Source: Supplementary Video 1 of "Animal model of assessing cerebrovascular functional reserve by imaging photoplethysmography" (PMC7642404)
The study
The authors film the cortex of anaesthetised adult male Wistar rats through thinned, intact parietal bone under polarised green light (530 nm), and test whether contactless imaging photoplethysmography can follow the response of intracranial vessels to intravenous dorzolamide, a carbonic anhydrase inhibitor.

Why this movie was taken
It maps one rat over the whole protocol: baseline (0-120 s), injection (120-180 s), observation (180-360 s). Colour overlaid on the grey cortex image is APC, the amplitude of the light signal oscillating at the heart rate, in percent (blue low, red high; scale about 0.2-1.3%). Each map averages 10 heartbeats; maps were calculated every 10 s. Left: protocol stage and clock. Coloured squares (0.59 x 0.59 mm) are selected areas; if placed as in the paper's Fig. 2, red, blue and magenta are at large arteries, black at a large vein, green and cyan between large vessels. The bottom graph plots APC in these areas, normalised to baseline, against time. No scale bar.

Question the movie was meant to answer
Does pulsation amplitude change over the protocol, and if so when, where, and how similarly in different areas?

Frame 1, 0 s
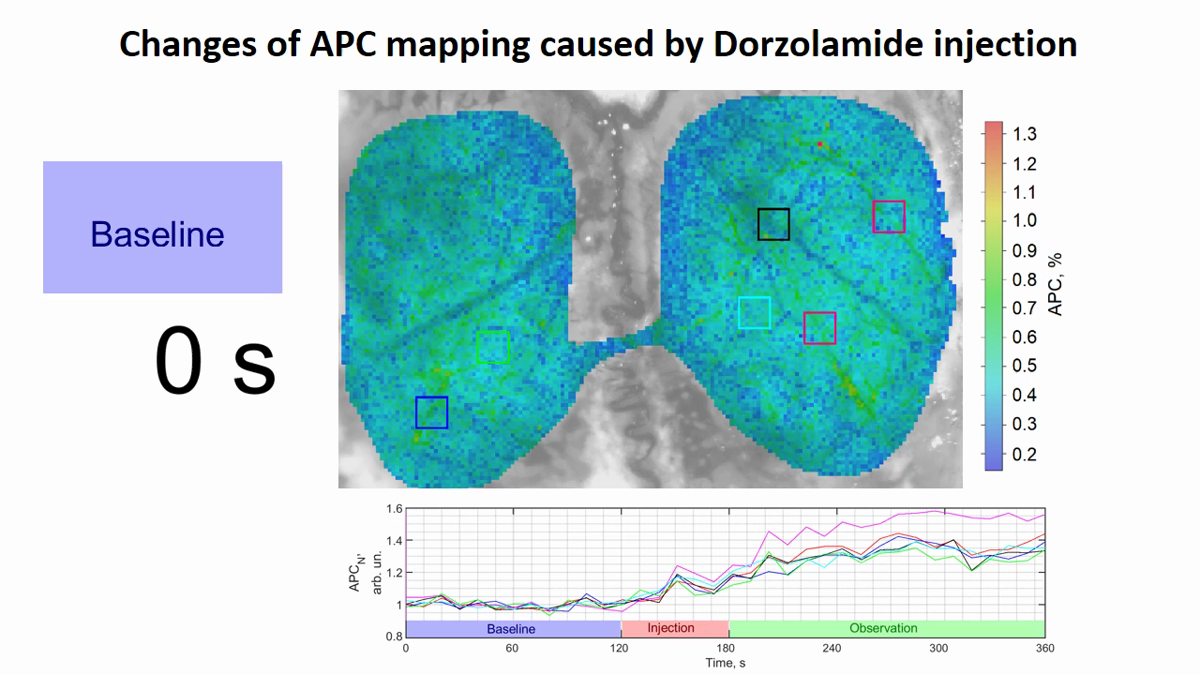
The pial arteries, the parenchymal microvessels they feed and the draining veins of both hemispheres are being filmed through thinned parietal bone. Each heartbeat sends a pressure wave into the arteries, and their walls stretch according to pressure, stiffness and smooth-muscle tone. Haemoglobin absorbs green light strongly, so beat-to-beat changes in blood volume modulate the returning light. APC reports the size of that modulation, not blood flow itself. Arterial pulsation may also squeeze the neighbouring tissue and its capillaries, which could explain why areas between large vessels pulse too.

Dorzolamide will test how far these vessels can still relax. Carbonic anhydrase inhibition slows CO2 hydration and impairs its removal; the resulting CO2 retention and acidosis are known to relax cerebral arteriolar muscle.

At 0 s the rat is undrugged and the vessels hold their resting tone. Most of the cortex pulses at only about 0.4-0.6%, with stronger branching streaks near 0.7-0.9% that are probably pial arteries, while the broad oblique vessels, probably veins, do not stand out. Lower values along some margins could reflect vessel supply or bone optics. The graph already plots the full protocol; its baseline portion stays within several percent of 1 in all areas, giving a steady reference.

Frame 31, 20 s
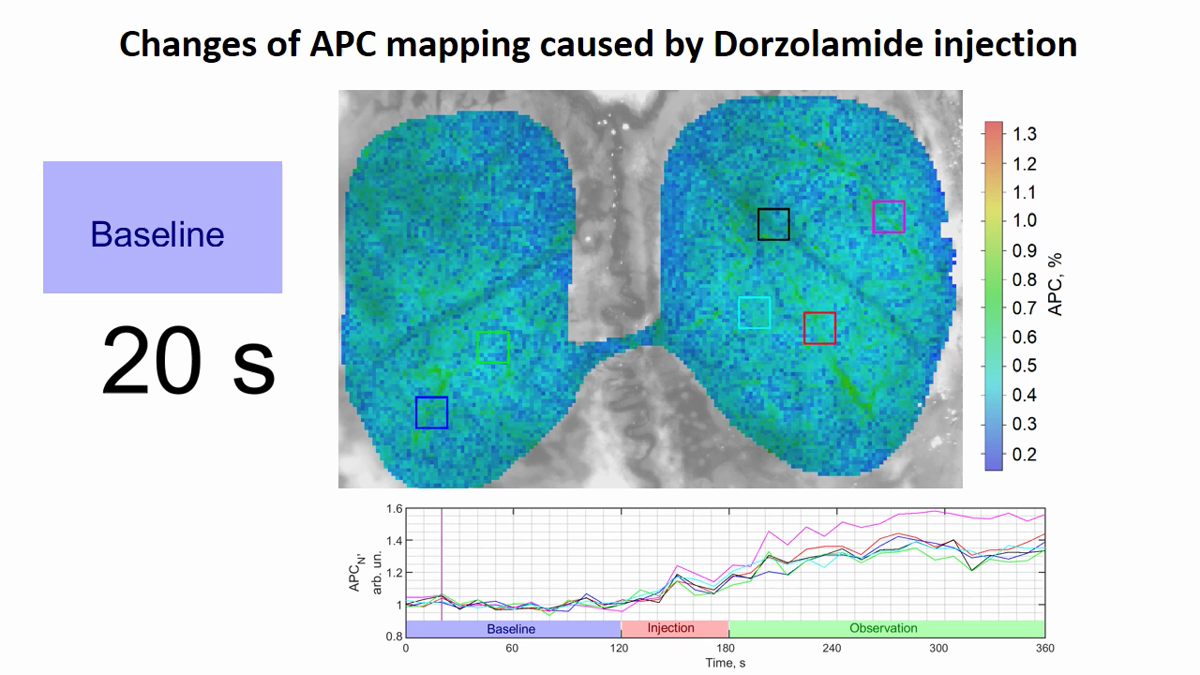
The undrugged vessels stay at rest, with no sustained change in pulsation. The streaks thought to be pial arteries weaken slightly, from spots near 0.8-0.9% to mostly about 0.6-0.7%, and more of the cortex between them falls to about 0.3-0.4%. Yet the graph puts the selected areas a few percent above baseline at 20 s, so map and traces disagree and this dip should not be read as vasoconstriction.

The streaks keep their positions, which supports their being fixed by vascular anatomy rather than noise. Ten beats of a rat heart last only about two seconds, so each map samples just a breath or two and part of any slower cycle. Breathing-linked pressure swings or spontaneous vasomotion, the slow rhythmic change in arteriolar muscle tone, could shift such a short sample, as could measurement noise; the movie cannot separate them. A drug response must exceed this variation and persist.

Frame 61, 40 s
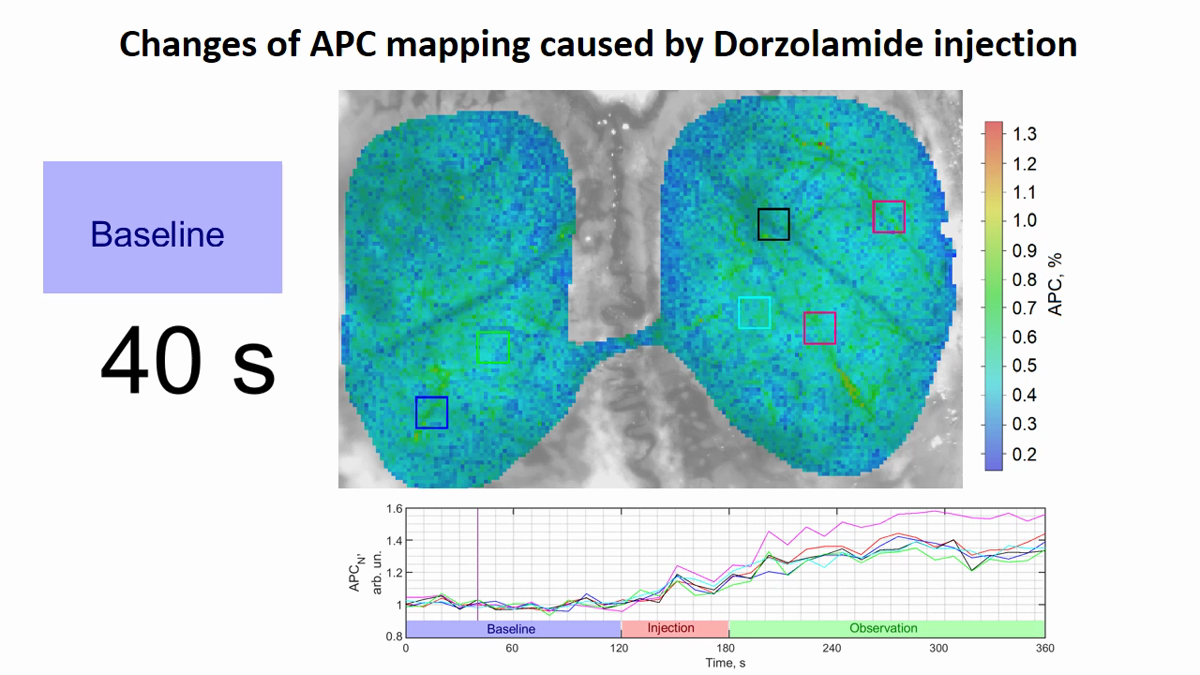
The resting vessels show no lasting change: the dip in pulsation at 20 s has reversed without any drug, which supports the earlier decision not to read it as vasoconstriction. The probable pial arteries are back to about 0.7-0.9% along the same branches, and the cortex between them has returned to roughly 0.4-0.6%.

Both hemispheres recovered together, in arterial streaks and intervening tissue alike. That favours a shared influence, such as a breathing-linked change in arterial pulse pressure or a measurement effect common to the whole field, over separate arterioles each changing their own muscle tone. The movie records neither pressure nor breathing, so this remains a guess.

The graph still does not follow the map: its traces are slightly lower at 40 s than at 20 s, though all lie within a few percent of 1. The safest reading is a stable resting circulation, with map-to-map swings that the drug response must outlast.

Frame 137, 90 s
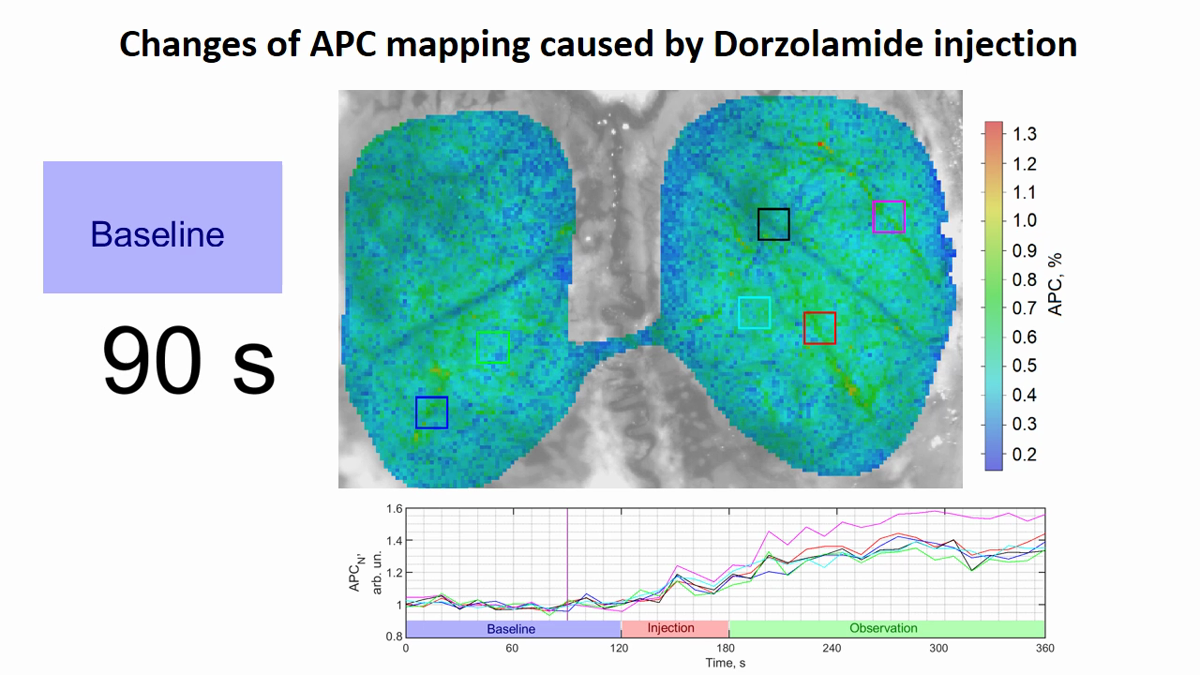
The undrugged circulation is still at rest: pulsation swings up and down without building. It rises across both hemispheres around 50 s, falls again by 80 s, then recovers at 90 s, so the stronger map now is one crest of the fluctuation already described rather than early vasodilation. The traces stay within several percent of 1. Most share the small rise from 80 to 90 s, but they show no clear counterpart to the 50 s crest.

The probable pial arteries now stand out at about 0.7-0.9% in their strongest segments. One spot on the branch leading to the magenta area reaches roughly 1.2%. It recurs at the same place, but its strength jumps between maps far more than the artery around it, so motion at a sharp edge is at least as likely as a wall that stretches more there.

The broad oblique vessels pulse at about 0.4-0.5%, only about a tenth less than the cortex beside them. That small deficit fits veins, since arterioles and capillaries normally damp most of the pressure wave before it reaches them, but at rest it is too slight to identify them.

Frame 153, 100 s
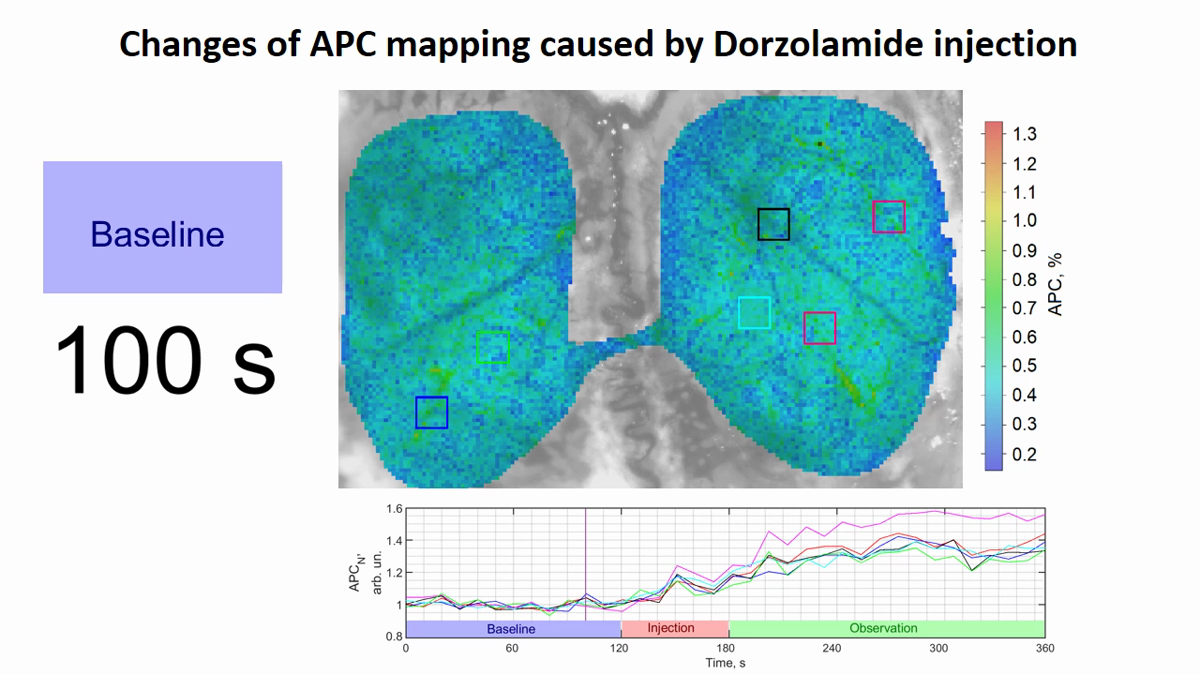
The undrugged circulation remains at rest, and the crest seen at 90 s has passed. Pulsation falls again across both hemispheres, with much of the cortex between large vessels dropping from roughly 0.4-0.6% to 0.3-0.5%. The probable pial arteries fade too, most clearly on the branch leading to the magenta area. Segments beyond the red area and beside the blue one still reach about 0.8-0.9%, so the arterial pattern persists while its strength varies.

Most traces nevertheless sit a few percent above baseline at 100 s, the same mismatch as at 20 s: map down, graph slightly up. Perhaps the maps and traces average different beats or process the signal differently; the movie does not say. This weakens a reading of these short swings as real changes in arteriolar tone, though a brief drop in pulse pressure remains possible. Only a sustained rise seen in both should count as dilation.

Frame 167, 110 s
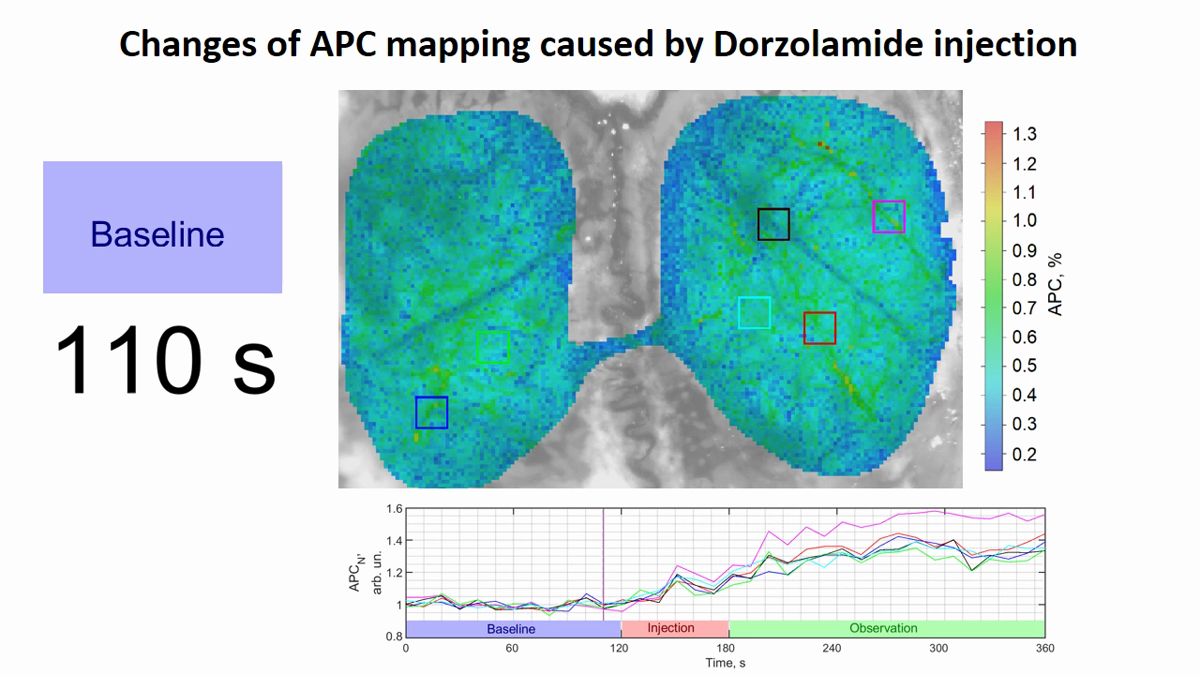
The undrugged circulation is still at rest, and the dip at 100 s has reversed within one map, as the 20 s dip did by 40 s. Both hemispheres regain pulsation together. The probable pial arteries return to about 0.7-0.9% in their strongest segments along the same branches, and the cortex between large vessels is back near 0.4-0.6%. The broad oblique vessels rise with the cortex around them and stay only slightly below it.

The traces move the opposite way, slipping from a few percent above baseline to about 1. A graph running one step behind the maps would align this pair, but not the rest of the baseline: the strong 50 s crest has no counterpart in the traces at 50 or 60 s. A simple delay therefore does not explain the mismatch. The swings span the whole field, which still favours a shared cause such as pulse pressure or a common measurement effect. With map and traces disagreeing by several percent, a drug onset smaller than that could not be timed.

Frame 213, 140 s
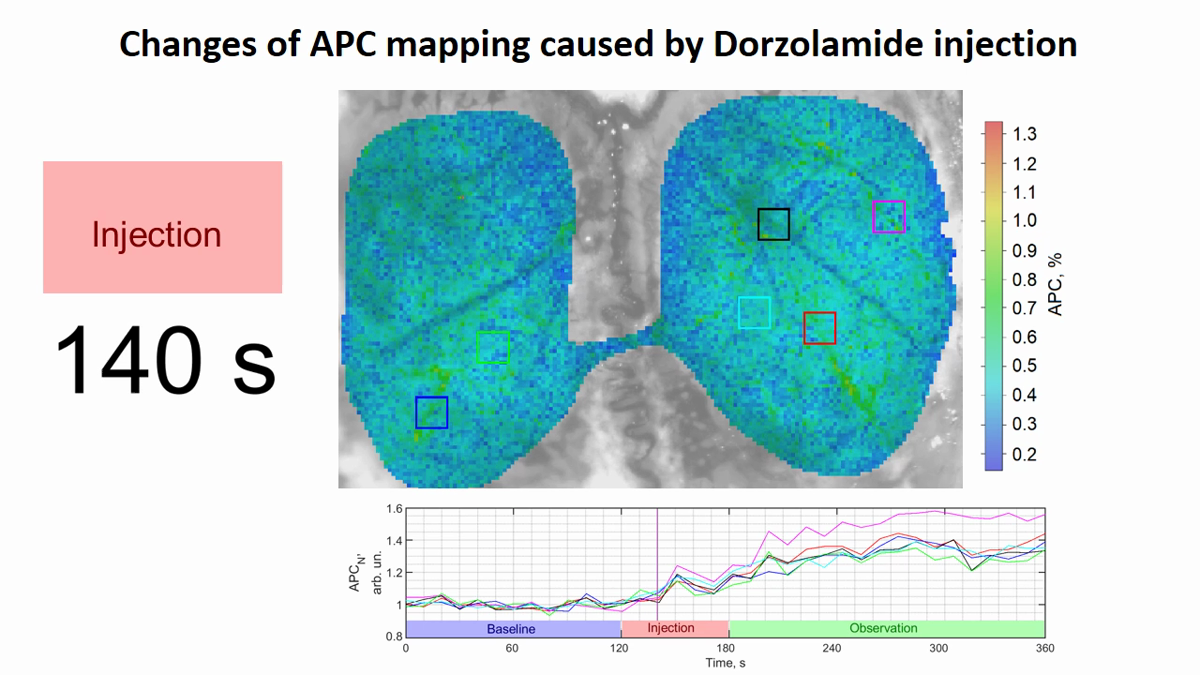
Dorzolamide has been entering the blood since 120 s, but the cortical vessels show no clear response by 140 s. Pulsation dips slightly at 120 s, recovers at 130 s, then falls again in both hemispheres. Much of the cortex between large vessels is now about 0.3-0.5%, and the probable pial arteries weaken with it. The map is about 4% below its baseline average, within the resting swings.

The traces sit roughly 1-10% above baseline, only marginally beyond their resting peaks and opposed by the map, so this is too little to call dilation. A delay is plausible: blood crosses a rat's circulation in seconds, but carbonic anhydrase is so abundant that nearly all of it must be inhibited before CO2 handling suffers, and CO2 must then build up around the arterioles.

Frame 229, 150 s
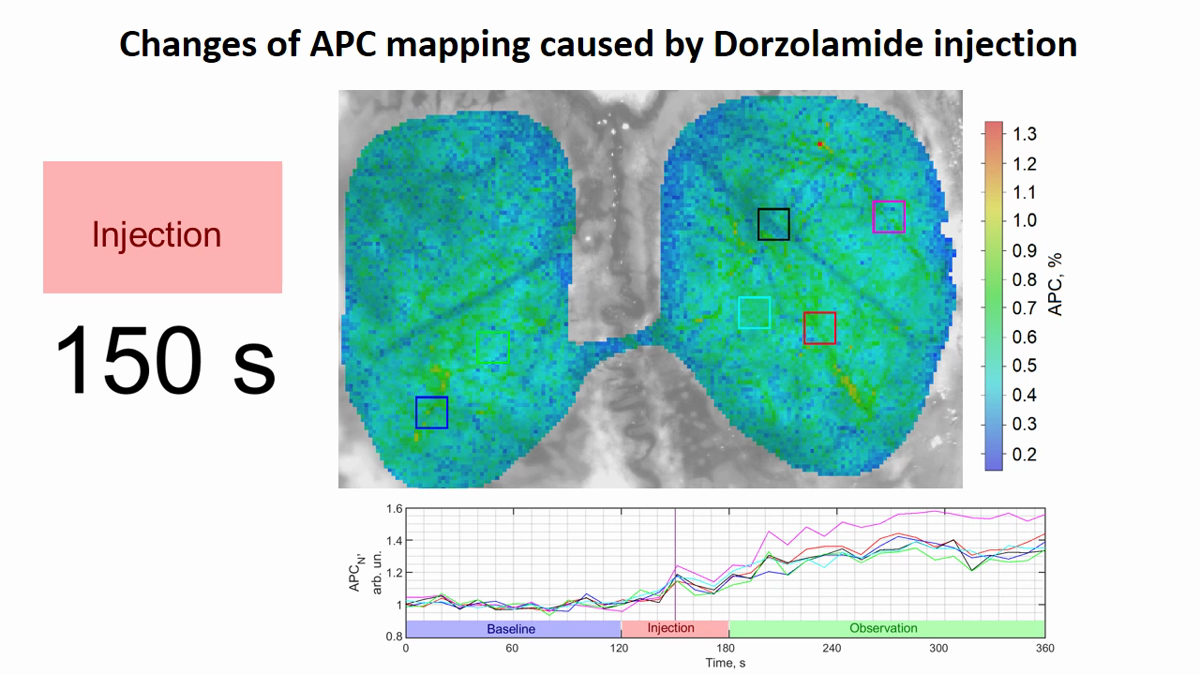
The selected areas pulse clearly more strongly in the traces, 30 s into the injection: this is the first candidate drug response. All six jump from a few percent above baseline to about 1.15-1.25, highest in the magenta area, which is outside their resting range. The map rises too, in both hemispheres, but much less: it averages about 7% above baseline, barely more than the resting crest at 50 s. Its probable pial arteries strengthen only slightly beyond that crest, and most of the cortex between large vessels is near 0.4-0.6%. In the map the red, blue, cyan and green areas gain about 10-15%, while magenta and black stay within their resting range. Map and traces therefore agree on direction but not on size or place.

CO2 retention may be starting to relax arteriolar muscle, letting walls yield more to each beat. But a rise in both hemispheres at once could also come from higher pulse pressure, perhaps from the injected fluid itself, or be another resting swing. This first step alone does not prove dilation.

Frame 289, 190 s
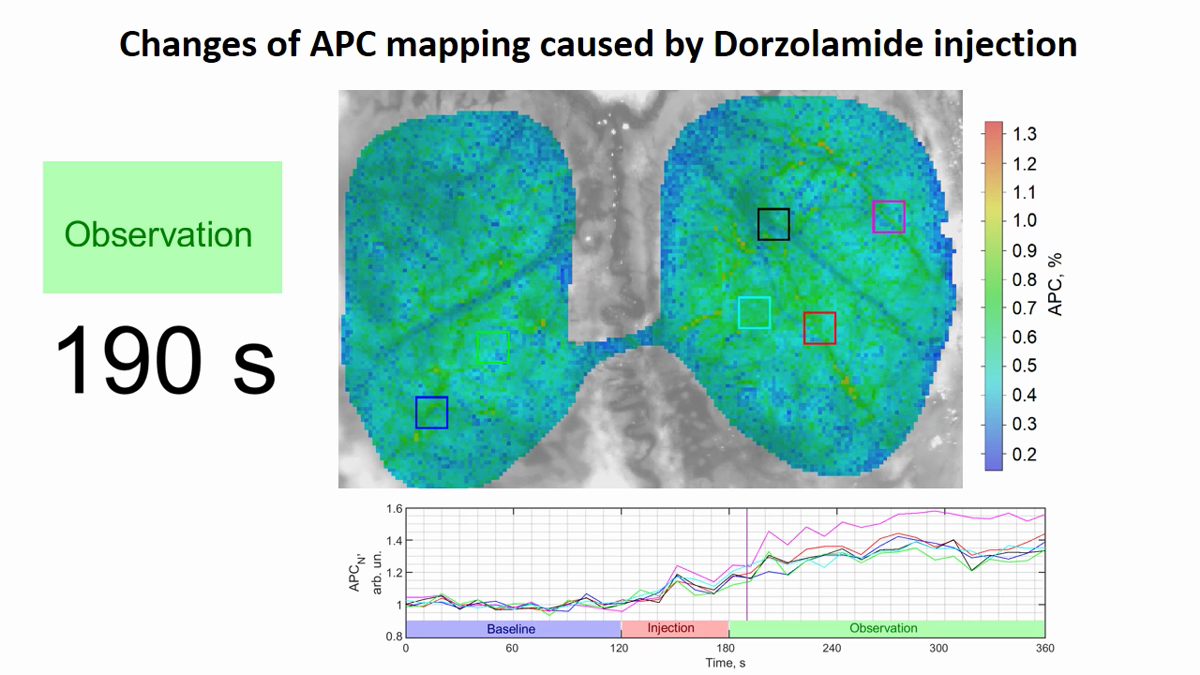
The cortical vessels are holding a stronger pulse after the injection has ended, and now the maps show it as well as the traces. Pulsation eases at 160-170 s, when the map falls back into its resting range and the traces drop to about 1.06-1.17; both then recover in both hemispheres. At 180 and 190 s the map stays about 9% above baseline, the first time it holds beyond any resting crest. By 190 s the traces reach about 1.13-1.25, with cyan now level with magenta. No trace has returned to baseline since 150 s.

Probably an ordinary resting swing, or a brief effect of the injection, rides on a slower rise as CO2 builds up and arteriolar muscle relaxes. Injected fluid alone is less convincing but not excluded only 10 s after its end.

The black area rises too, yet the broad oblique vessel near it gains less than the cortex on either side. Its trace therefore may reflect neighbouring arteries and tissue more than venous dilation, which would also help explain why distant areas change so similarly.

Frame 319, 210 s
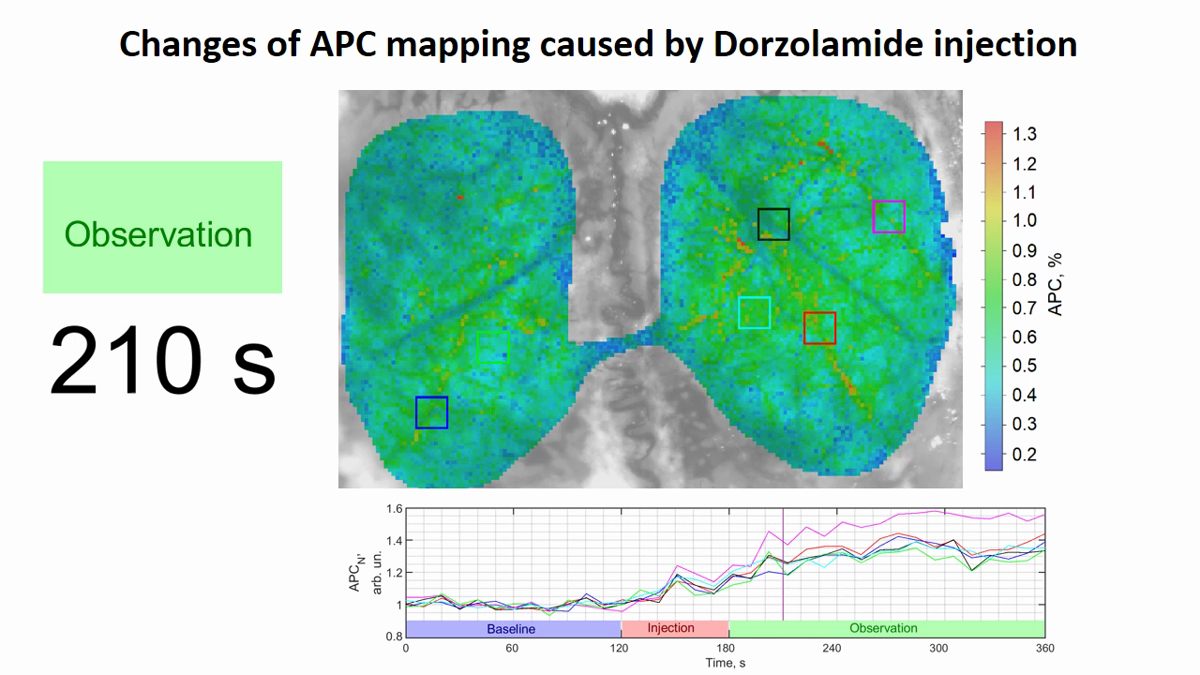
The cortical vessels are pulsing still more strongly after the injection has ended, so the response is growing rather than fading. At 200 s the map strengthens slightly; at 210 s it makes its first large step, to about 23% above baseline. The strongest segments of the probable pial arteries reach about 0.9-1.0%, and much of the cortex between large vessels about 0.5-0.6%. Both hemispheres rise, the one holding the red and magenta areas slightly more. Brief loading by injected fluid now explains this less well. Progressive CO2 build-up fits better: relaxed arteriolar muscle probably lets walls stretch more and passes more of each pulse into smaller vessels. Raised systemic pulse pressure remains possible.

The selected areas begin to separate. Near 200 s the magenta trace reaches about 1.45, most others about 1.3, and blue only 1.2. The map does not reproduce the magenta lead: that square gains about 20% by 210 s, while red and cyan gain 35-45%. The lead should not yet be read as a special property of that artery. The traces ease at 210 s as the map strengthens, so their timing still disagrees.

